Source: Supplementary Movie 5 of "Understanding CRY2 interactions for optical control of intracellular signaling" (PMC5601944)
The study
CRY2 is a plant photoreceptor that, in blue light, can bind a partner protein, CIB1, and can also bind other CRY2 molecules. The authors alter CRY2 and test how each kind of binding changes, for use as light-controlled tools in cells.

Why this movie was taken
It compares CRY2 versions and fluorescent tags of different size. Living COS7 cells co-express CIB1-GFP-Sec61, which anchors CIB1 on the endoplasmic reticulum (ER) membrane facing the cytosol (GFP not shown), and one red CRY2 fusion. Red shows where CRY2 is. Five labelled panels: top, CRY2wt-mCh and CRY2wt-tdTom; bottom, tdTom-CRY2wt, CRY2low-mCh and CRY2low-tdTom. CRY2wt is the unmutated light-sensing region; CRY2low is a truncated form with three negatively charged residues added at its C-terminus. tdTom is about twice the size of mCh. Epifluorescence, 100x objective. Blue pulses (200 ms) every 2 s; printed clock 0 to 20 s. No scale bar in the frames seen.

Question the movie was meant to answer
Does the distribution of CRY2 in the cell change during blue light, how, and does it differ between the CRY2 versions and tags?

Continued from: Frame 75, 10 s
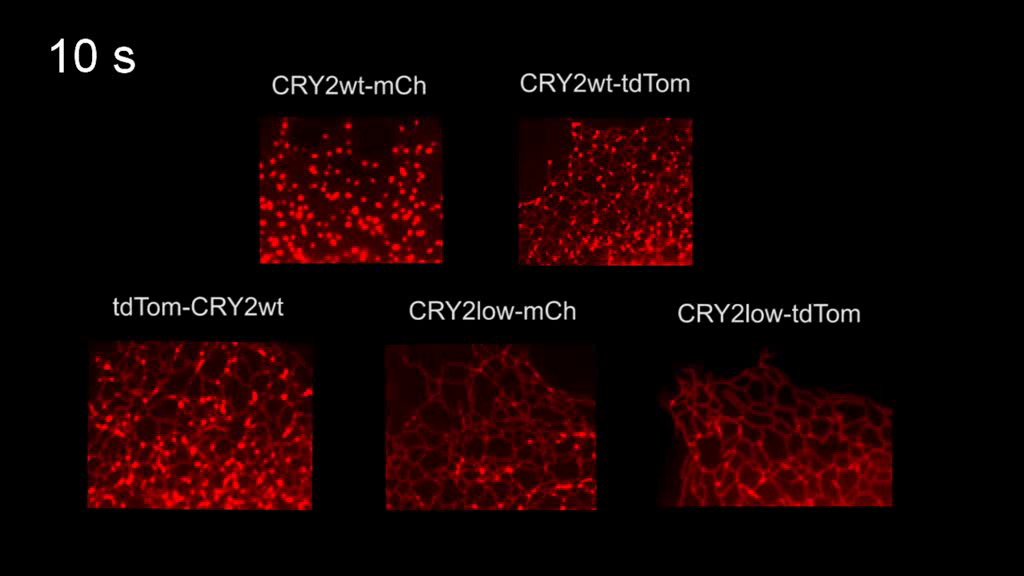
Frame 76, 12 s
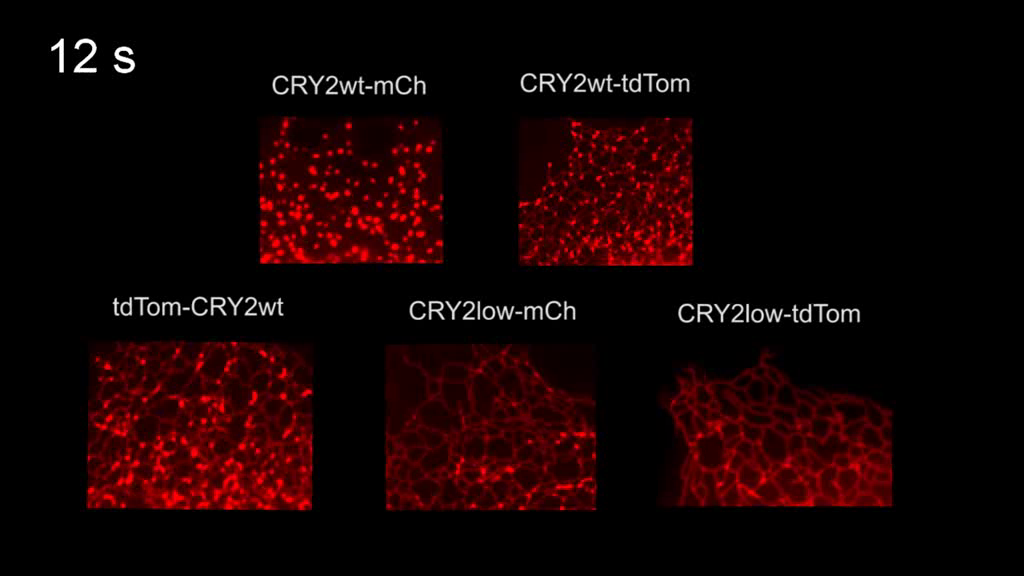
CRY2 self-association is now in a slow phase, with clusters mostly holding their positions along the ER. In tdTom-CRY2wt, nearly every bright point and rod persists, and the tubules between them keep the same average brightness as at 10 s. CIB1-bound CRY2 is therefore not visibly draining from these tubules into the clusters across this step; a spread pool and a clustered pool coexist on the same membrane. CRY2wt-tdTom differs a little: its tubules fade slightly while its beads brighten, so CRY2 there may still be gathering.

CRY2wt-mCh clusters nearly keep their number and places. Most close neighbours still look separate, so fusion is slow or rare once CRY2 has condensed.

In CRY2low-mCh, the small points near the thin edge persist faintly into this clock step, so weak local self-association remains possible there; the brighter puncta still lie mostly in the denser interior network. CRY2low-tdTom stays on continuous tubules, with CIB1 binding still dominant.

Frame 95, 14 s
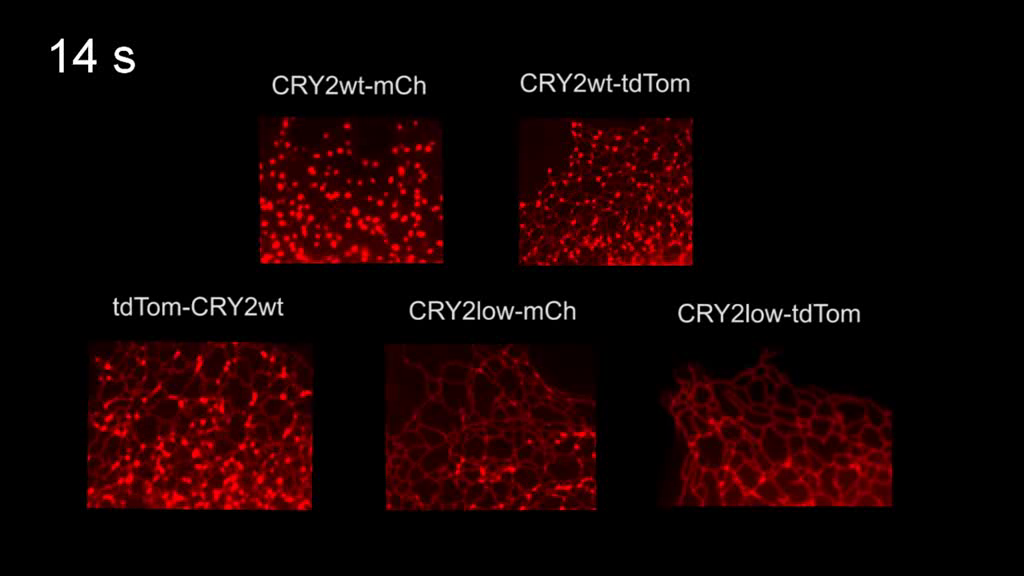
CRY2 remains in its slow phase, with clusters being repositioned on the ER more than they grow. In tdTom-CRY2wt, most points and rods can be matched to earlier ones, but as the clock advances a few near the upper part of the cell shift or lengthen slightly while neighbouring polygons change shape. Clusters tethered through CIB1 would probably be carried by such ER movement, though two close clusters merging in the blur could also look like a longer rod. Tubules between them stay visible but dim by a few per cent by 14 s as the clusters brighten slightly, so a little CIB1-bound CRY2 may still be joining the clusters.

CRY2wt-tdTom beads look somewhat rounder and better separated along their faint network, which fits continued slow condensation. CRY2wt-mCh clusters keep their number and places, with no clear fusion. In CRY2low-mCh the existing puncta brighten slightly, with few additions, and CRY2low-tdTom remains on continuous tubules after 14 s of pulses, so its CIB1 binding still proceeds with little visible self-association.

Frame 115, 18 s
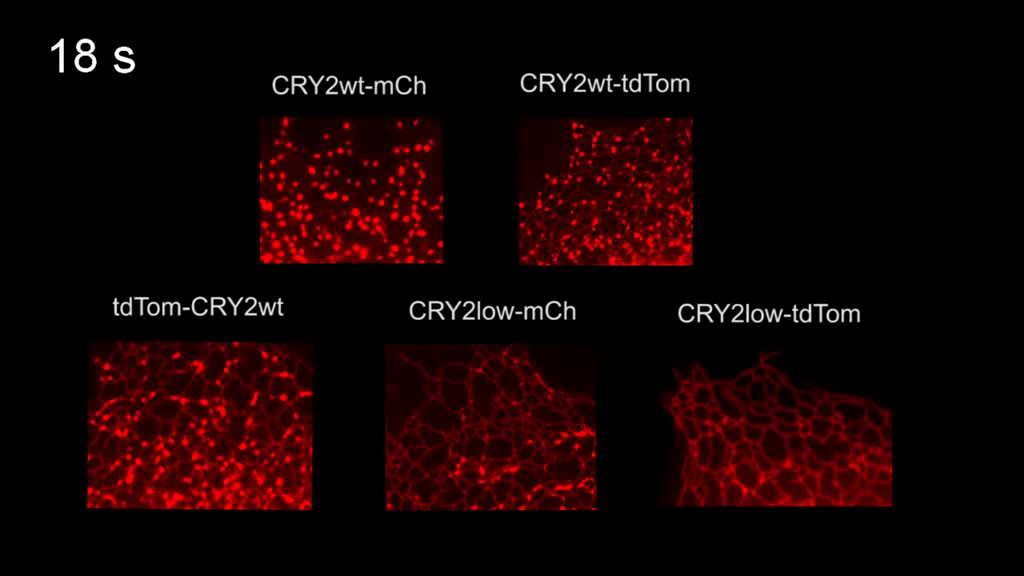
CRY2 self-association continues to remodel tdTom-CRY2wt slowly, now reshaping existing clusters more than adding new ones. By 16 s, a rod near the upper part of the cell has shortened into compact points beside an ER junction as the neighbouring polygons shift, and this arrangement largely holds to 18 s. Clustered CRY2 may be sliding together along the tubule, or the tubule may have moved or turned. The lengthening I noted at 14 s was therefore probably repositioning, not growth. Tubules remain visible between clusters, so CRY2 stays divided between clustered and spread, CIB1-bound pools.

CRY2wt-tdTom keeps discrete beads on a faint network, while CRY2wt-mCh clusters largely hold their places without clear fusion. CRY2low-mCh retains its few puncta and short rows. CRY2low-tdTom stays on continuous tubules, and its brighter junction spots do not grow, which supports overlapping ER rather than clustering there. After 18 s of pulses, combining CRY2low with tdTom still gives recruitment with the least visible self-association.

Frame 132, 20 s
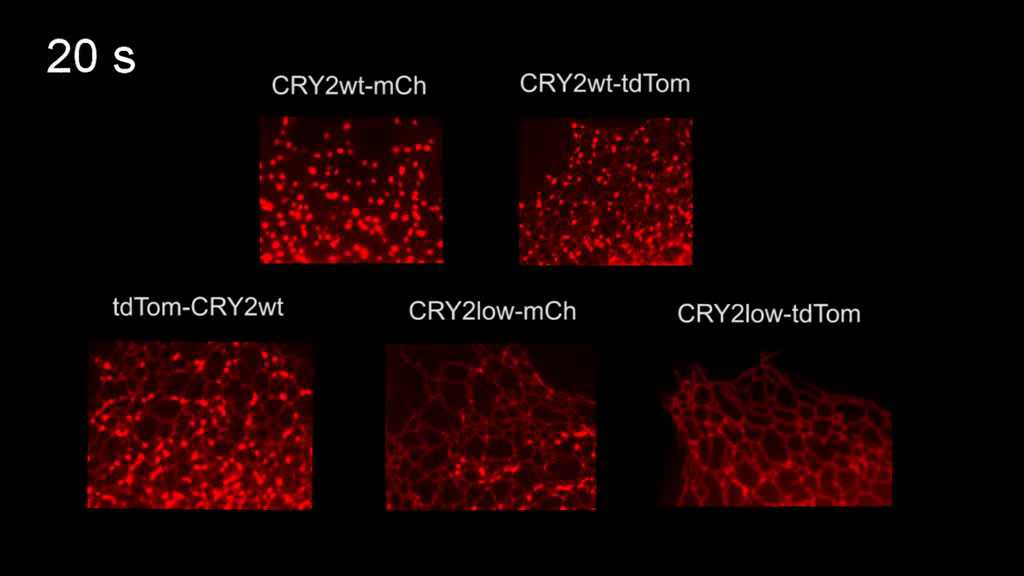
CRY2 ends the recording close to the arrangement of the last several seconds, with small movements and no new phase of self-association. In tdTom-CRY2wt, most points and rods persist while nearby ER polygons shift, and the tubules between them keep their brightness, so clustered and spread CRY2 seem to have reached a near balance. CRY2wt-mCh stays in large clusters, slightly fewer of which can now be told apart, as some neighbours touch or merge. CRY2wt-tdTom stays in smaller beads on a faint network. CRY2low-mCh keeps its puncta, brighter than at first, and CRY2low-tdTom remains on continuous tubules that still rearrange.

Over 20 s, CIB1 began to capture every version within about one clock step, whereas clustering differed: fastest and most complete in CRY2wt-mCh, reduced or delayed with tdTom, and least visible with CRY2low-tdTom. This fits the CRY2low changes and the bulky tag both hindering CRY2 contacts after recruitment. With one cell per construct, expression differences remain possible, and without a dark period, reversibility is untested here.

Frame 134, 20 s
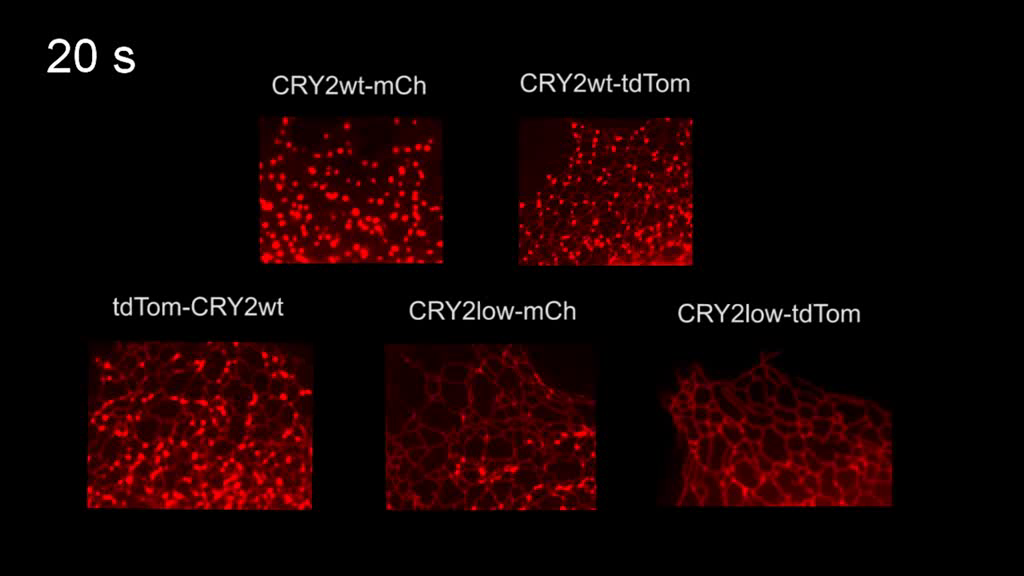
CRY2 keeps its final distribution in all five cells, and the clock stays at 20 s, so this interval cannot show whether clustering has stopped. CRY2wt-mCh clusters remain with no clear mesh between them, while CRY2low-tdTom still follows continuous ER tubules. The slight late change, finer tubules and crisper points in several cells together, is another video refresh and not new binding.

The sharper view does show faint tubules linking the beads in CRY2wt-tdTom and the points and rods in tdTom-CRY2wt. Some CRY2 therefore remains spread along the ER, presumably bound to CIB1. CRY2low is truncated as well as charged, and these panels alone cannot separate the two effects. A companion movie of other cells helps: with the same truncation, one added negative residue still allows strong clustering on the ER, while three leave a mostly continuous network, so charge probably contributes.

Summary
CRY2 starts mostly cytosolic in four cells at 0 s; tdTom-CRY2wt already shows a faint mesh that matches its later ER. Blue light activates CRY2, and by 2 s CIB1 has captured it on clear ER networks in four cells as free CRY2 is depleted; CRY2wt-mCh is mottled and hazier. CIB1 probably concentrates active CRY2 on this membrane, where self-association then differs. CRY2wt-mCh condenses into about 120 large, round clusters by 4 s, and its visible mesh is lost. CRY2wt-tdTom forms small beads from 4 s that keep brightening, more and more slowly, on a fading network until about 16 s. tdTom-CRY2wt stays mostly continuous until 6 s, then shows points and short rods at 8 s. CRY2low-mCh keeps a network with puncta from 4 s, mostly in its denser interior, which slowly brighten. CRY2low-tdTom remains along tubules; much of its sharpening at 8 s looks like refocusing. From about 14 s, clusters mainly shift with the remodelling ER.

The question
Yes, CRY2 redistributes during blue light. Comparing 0 s with 2 s shows recruitment in every cell, so neither the tags nor CRY2low prevents CIB1 binding. The 4, 8 and 20 s images show that clustering differs: strongest in CRY2wt-mCh, smaller or later in both tdTom fusions of CRY2wt, sparse in CRY2low-mCh and least visible in CRY2low-tdTom. The movie answers clearly for these cells but only partly for the constructs in general. It shows one cell each, with unknown expression and no CIB1 signal. It cannot separate truncation from added charge, but in companion Movie 4 the same truncation clusters strongly with one added negative residue and little with three (one cell each), so charge probably contributes. Tag bulk cannot be separated from other tag properties.

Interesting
1. tdTom-CRY2wt clusters between 6 and 8 s, later than CRY2wt-tdTom. An N-terminal tag may hinder CRY2 contacts; with other fluorescent proteins, C-terminal fusions of CRY2 mostly clustered better than N-terminal ones, and clustering depended on concentration [PMC5482817]. Confidence is low to moderate: expression could explain the lag, and its abruptness is doubtful because the ER shifts several times more than usual in that step, as also in CRY2low-tdTom and some companion recordings. Test: measure onset against CRY2 and CIB1 levels in many cells, imaging faster with fixed focus.

2. CRY2wt-mCh clusters mostly stay separate, but not entirely: about 120 can be told apart at 4 s and 102 at 20 s, and one pair becomes a single body by 6 s. In companion Movie 1, CRY2wt clusters fall from 44 to 32 between 10 and 96 s while their typical size grows. Slow fusion is therefore likely, limited perhaps by ER tethering or a stiff interior; overlap or loss of focus could add to the fall. Test: photobleach single clusters, and compare CIB1 on the plasma membrane. Omitting CIB1 would not help, as CRY2wt-mCh alone forms no visible clusters over 500 s in companion Movie 2.

3. CRY2low-mCh puncta concentrate in the denser ER away from the cell edge (21 of 24 bright spots at 4 s), at sites already brighter at 2 s, and slowly brighten until about 16 s. Local CIB1 density or ER crowding may favour residual self-association. Confidence is low to moderate, because overlapping ER could contribute to their position. Test: image CIB1-GFP and an independent ER marker alongside CRY2 from uncompressed data, with optical sectioning.

